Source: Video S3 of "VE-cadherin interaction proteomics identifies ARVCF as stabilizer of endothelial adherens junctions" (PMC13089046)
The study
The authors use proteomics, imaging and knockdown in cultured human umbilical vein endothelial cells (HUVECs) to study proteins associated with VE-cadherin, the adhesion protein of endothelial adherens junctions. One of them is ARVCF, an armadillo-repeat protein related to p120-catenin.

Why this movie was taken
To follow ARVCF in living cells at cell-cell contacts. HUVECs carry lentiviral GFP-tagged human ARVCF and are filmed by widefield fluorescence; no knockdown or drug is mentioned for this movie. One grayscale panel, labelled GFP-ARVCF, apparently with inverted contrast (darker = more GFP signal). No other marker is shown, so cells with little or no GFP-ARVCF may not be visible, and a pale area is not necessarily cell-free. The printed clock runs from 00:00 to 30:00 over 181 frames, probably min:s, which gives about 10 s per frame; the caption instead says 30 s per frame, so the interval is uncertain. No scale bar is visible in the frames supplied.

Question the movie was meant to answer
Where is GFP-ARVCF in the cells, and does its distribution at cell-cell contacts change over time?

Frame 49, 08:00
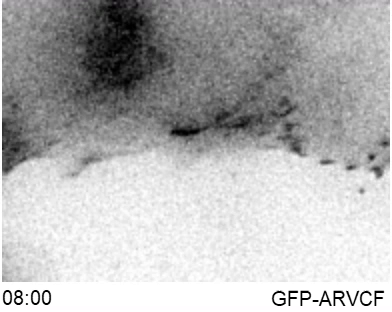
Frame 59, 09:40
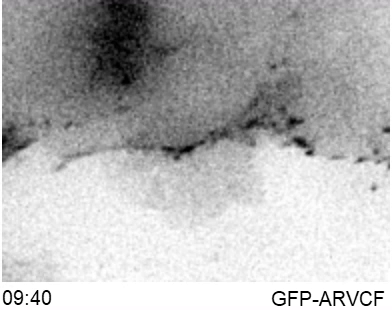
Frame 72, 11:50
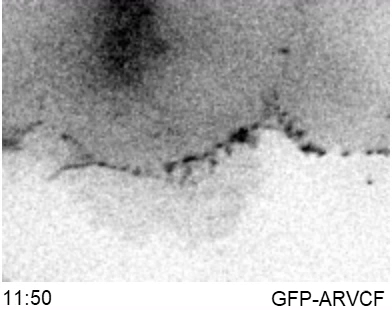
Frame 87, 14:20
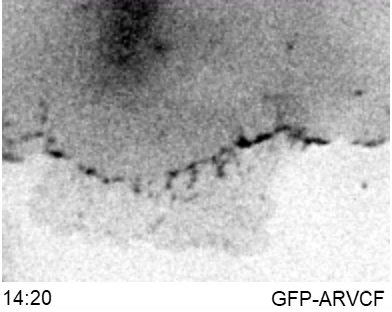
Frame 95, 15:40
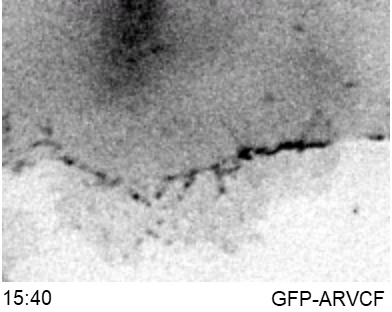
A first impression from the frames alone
An ARVCF punctum appears beside the junction, waits, then travels away into the pale region: possible uptake by the neighbour. Seen: around frame 37 a punctum lies just outside the ARVCF clusters of the right tip. It stays near there until about frame 87, then moves outward and somewhat toward the left by frame 109, against the small drift of the border. No visible fibre links it to the cell. Established: VE-cadherin-dependent trans-endocytosis between cultured endothelial cells has been reported. Inference: a piece of junction carrying the labelled cell's cadherin-ARVCF may have been pinched off and carried into the unlabelled neighbour. The wait followed by directed movement would suit internalisation and then transport. The notes only suggested a vesicle in a weakly expressing neighbour.

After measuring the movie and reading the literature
A junction fragment buds off toward the neighbouring cell
In one movie, a single dot of the junction protein ARVCF buds off the edge of a blood-vessel lining cell, stays near it for about nine minutes and then moves away in bursts into the unlabelled area next door, possibly because the neighbouring cell has swallowed a piece of the junction, which was not tested.

What could not be tested comes first. Whether the neighbour takes up the dot needs a recipient membrane or endosome marker, and the cause needs inhibitors; neither exists for this movie. Uptake is therefore inferred, and the count behind it is one event.

Adherens junctions join two cells, so when they are pulled apart a piece may end up in either partner. The first reader suspected that one ARVCF dot had been taken up by the unlabelled neighbour.

The dot is real: one object tracked over frames 28-111, about 40-69 grey levels against a noise SD of about 3. Its origin is clearer than first reported. At frames 29-31 it is a bud on the side of a bright junctional cluster, and the neck is lost over frames 31-33. It then stays near the cell for about nine minutes, with a median step of 1.1 px per frame. It drifts in the same direction as the border, but the steps of the two are hardly correlated. From frame 86-88 it leaves in bursts of about 7-14 px per frame separated by rests. The lamellipodium does not explain this, since the first jump precedes its arrival and the last run occurs while it retracts. Brightness falls by about a quarter, for reasons not separated.

Separation of junction material was seen in 2 of 2 other movies. In the two-colour movie, before the blocking-antibody caption, a finger positive for ARVCF and VE-cadherin thins, beads and leaves a double-positive remnant. In the control half of the VE-cadherin-GFP movie a dot separates beside the junction. Neither was seen to travel in bursts, so the travel is 1 of 3, which speaks against a general claim. A dot can also hang on a fibre almost too faint to see. In the main movie a weak excess lies between dot and border late in the wait, but the background there is uneven and the averages are only suggestive.

The bursts far from the donor are my main reason for preferring transport inside the neighbour, at about 55%, over a fragment outside cells or a hidden tether.

The source paper reports only the punctate-to-continuous change of ARVCF in what I read; part of the top row of Fig 5D was cropped in my view. The process is known: VE-cadherin with p120- and beta-catenin buds from HUVEC junctions into neighbours (PMC3946293). What is left as new is ARVCF on such a fragment, in one event. Co-culture with cells carrying membrane and early-endosome markers would decide: recipient membrane should enclose the dot before the bursts start, and blebbistatin should make such events rarer.

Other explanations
1. Fragment outside cells (broken retraction-fibre tip, migrasome-like, or debris), about 22%. For: mmc2 shows a finger breaking, and its remnant did not travel in bursts. Against: a substrate-bound remnant should be static, and free debris should not stay near the border for about 9 min. Transport on the neighbour's surface stays possible.
2. Still linked to the donor by a fibre too dim to see, about 15%. For: in mmc2 frames 46-64 a bright dot sits at the end of a very faint fibre. In the main movie an excess lies between spot and border at frames 58-70 (+4.0, SEM 0.8) and 71-85 (+5.7, SEM 1.0) against 200 shifted controls with SD 1.7 and maximum 2.6. Against: no excess at 44-57 (-0.7, SEM 1.9), 88-98 (+0.5, SEM 1.2) or 99-109 (-0.3, SEM 1.1); the band below the spot is also off zero at 71-85 (-3.5, SEM 0.8), so the background is uneven; the angle profile and averages show only a small upward bulge on a border glow. Suggestive for the wait, not shown.
3. Vesicle of a neighbour weakly expressing GFP-ARVCF, about 5%. For: a few faint spots (20-29 levels) lie elsewhere in the pale area. Against: the punctum is seen budding from the labelled border.
4. Carried or pushed by the lamellipodium, about 2%. It nears the spot at frames 102-104, but the first jump (88-92) precedes this and the last run (106-109) happens while it retracts.
5. Noise or track swap, about 1%: amplitude and small steps exclude it for 33-85; a check shows one spot at frame 86, inside the tracking gap.

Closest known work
PMC3946293 (opened, passages read), nearest: VE-cadherin-dependent trans-endocytosis. Same: HUVECs, buds leaving junctions and pulled into the neighbour, live imaging every 13 s, p120- and beta-catenin carried along, homophilic VE-cadherin required, blocked by blebbistatin. Left as new: ARVCF on such a fragment (the passage search for ARVCF returned no hit) and a wait followed by bursts in one track.
PMC8110786 (opened, passages read): asymmetric junctions turn over through subtle internalisation events, or elongate and break when EHD4 is depleted. Differs: no transfer of ARVCF in the passages read.
PMC4947187 (abstract opening only): pacsin2 and asymmetric VE-cadherin internalisation.
PMC12365025 (abstract opening only): migrasomes form on retraction fibres and can be absorbed by neighbours; basis for rival 1.
Cadherin fingers (Hayer 2016) is known here only as a reference in PMC8110786; not opened.

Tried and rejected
A first tracker failed before frame 92 because its seed was lost; replaced by one seeded at frame 43. The border estimate in a check merges spot and cell before about frame 43, so those gaps are not used. The pale-region detector missed the spot early, and in mmc2 the detector counted printed labels, so its rates are not used. The mmc2 remnant could not be followed past frame 41, so it is not claimed to be the dot seen later. A step-by-step test of co-movement with the border found almost none. The tether test was uneven and is not used as support. Within the limits of a check, no other bright spot in the main movie separated and travelled in this way.

